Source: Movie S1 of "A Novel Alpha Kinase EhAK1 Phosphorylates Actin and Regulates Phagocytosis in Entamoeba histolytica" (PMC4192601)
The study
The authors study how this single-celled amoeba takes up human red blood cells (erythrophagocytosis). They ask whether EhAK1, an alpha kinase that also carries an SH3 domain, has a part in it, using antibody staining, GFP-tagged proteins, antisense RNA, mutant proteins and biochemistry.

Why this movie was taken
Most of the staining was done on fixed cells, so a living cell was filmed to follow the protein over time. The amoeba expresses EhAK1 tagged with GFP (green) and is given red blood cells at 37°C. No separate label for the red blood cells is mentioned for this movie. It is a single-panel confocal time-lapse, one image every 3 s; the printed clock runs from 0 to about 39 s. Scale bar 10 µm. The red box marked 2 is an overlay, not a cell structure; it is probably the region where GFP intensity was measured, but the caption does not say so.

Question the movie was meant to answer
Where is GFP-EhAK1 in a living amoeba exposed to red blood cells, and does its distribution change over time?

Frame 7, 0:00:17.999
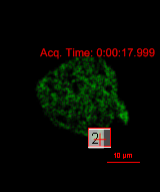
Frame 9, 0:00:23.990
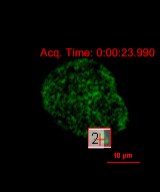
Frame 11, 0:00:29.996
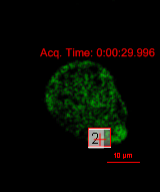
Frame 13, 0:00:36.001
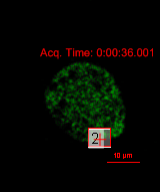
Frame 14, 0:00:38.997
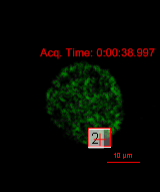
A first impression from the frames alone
GFP-EhAK1 peaks as the arm slows, and its local signal falls before the knob is withdrawn. In the frames, enrichment rises during the fast sweep at 27 s and peaks at 30 s (about 2.6 times the interior mean) as the tip slows and rounds into a knob. It eases to about 2.1 by 33 s while the knob keeps its place, and only then does the knob retract. A passive, vacuole-free lobe should keep roughly constant concentration until it is resorbed, so loss before retraction favours binding and release lasting seconds. Fixed-cell work places EhAK1 in cups and just-closed cups but not on separated phagosomes. It is an inference that the kinase leaves at a closure or stalling step. Focal movement and one-frame noise remain possible.

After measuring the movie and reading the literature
Kinase signal peaks as feeding-cup arms meet
In one filmed amoeba a tagged kinase is brightest just as the two arms of its feeding cup meet; the authors already plotted this, and the added claim that the signal fades before the bump pulls back is not supported.

The claim that sets this finding apart, signal lost before the knob moves, does not hold in the one event available. After 30 s the lobe's lower edge retreats about 0.9 µm every frame, beginning in the same interval as the fade, in 12 of 12 smoothing and threshold settings. The brightness drop over that step is within noise. No live volume marker, z-stack or second event exists to test release directly.

The brightening itself is real. The knob reaches 3.1 times the interior at 30 s and 2.9 at 33 s, above the brightest place anywhere else in the cell in all 14 frames, 2.45. By 36 and 39 s it is back within the range of ordinary cell edge. How far local concentration falls is unclear. The terminal 4 µm is dimmer at 39 s and the total excess signal drops by about two thirds, but the mean over the visible lobe does not end lower, and the box-corrected peak ends higher or lower depending on the assumed blending. The sure change is that the bright area shrinks, which retreat or focus could produce.

The view was also incomplete. The measuring box hides a second bright arm, recovered by subtracting the overlay and marked by the authors in Fig 3E, which is printed without the box. The arms meet at 27-30 s, so the knob is their meeting place. That the slowing is the arms meeting, and that part of the peak is two bright regions joining, is inference. Whether a red cell lay between them was not seen; no red-cell-sized hole appears, though much of the site is covered.

The paper reports the result: maximum at closure at about 30 s, then gradual decline, with a plotted curve. A fixed rectangle over their drawn box follows it with r = 0.98, the best of five regions I tried (0.79-0.98). Their fixed cells place EhAK1 in cups and just-closed phagosomes but not in phagosomes, their model has it leave on the way to the phagosome, and a fixed GFP-only control shows no cup enrichment. These support the authors' reading more than this movie can alone. EhC2B and EhARPC1 behave similarly; EhCaBP3 persists.

Conclusion: an already published rise and fall in one cell, seen partly through an overlay. The other two movies lack this protein, so repetition is untestable. Nothing supported is left as new.

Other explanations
1. Geometry or focus: the lobe shortens or leaves the plane, so bright area falls without release. About 60% as the main cause of the fade, and compatible with the best explanation. For: area, edge and signal change in the same frames; mean over the lobe does not end lower. Against: terminal mean is lower at 39 s.
2. Vacuole-free cytoplasm looks brighter than granular cytoplasm. About 15% as the whole cause of the brightness, plausible in part. For: no live volume marker. Against: fixed GFP-only cups are not bright.
3. Single-frame noise. Under 5% for the 30-33 s maximum (exceeds everything elsewhere in 14 frames); quite likely for the size of the 30-33 s step.
4. Release before withdrawal (first reader). About 5%: retreat is already under way by 33 s in 12 of 12 settings.
5. Two arms meeting with no cargo (empty or failed cup). About 15%. For: no lumen seen. Against: the box covers much of the site, one plane only.

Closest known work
Nearest: PMC4192601 (source, opened): same cell, same peak at 30 s, decline and link to closure. What is left as new: nothing supported; the added order 'loss before withdrawal' failed.
PMC3531509 (passages read): GFP-EhCaBP3 collects at attachment site and cup tips but stays after the phagosome detaches.
PMC4672914 (passages read): GFP-EhARPC1, recruited by EhAK1, is in cups until scission, absent from early phagosomes, and also rises and falls in pseudopods.
PMC7197785 (passages read): GFP-EhC2B stays at cup tips until closure and then detaches; also transient in pseudopods.
PMC4703981 (word search for live imaging only, no match): EhAK1 autophosphorylation.

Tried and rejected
Loss before retreat: rejected in 12 of 12 edge settings. 30-33 s drop beyond ordinary fluctuation: not shown. Fade as a fall in concentration: mixed, depends on the measure. Calibration of the box blending: failed, so absolute values under it are not used. RBC-sized lumen in the merged lobe: none found; the same search finds 1.7-2.7 µm dark holes elsewhere in every frame, but no RBC-sized positive control exists and much of the site is under the box.

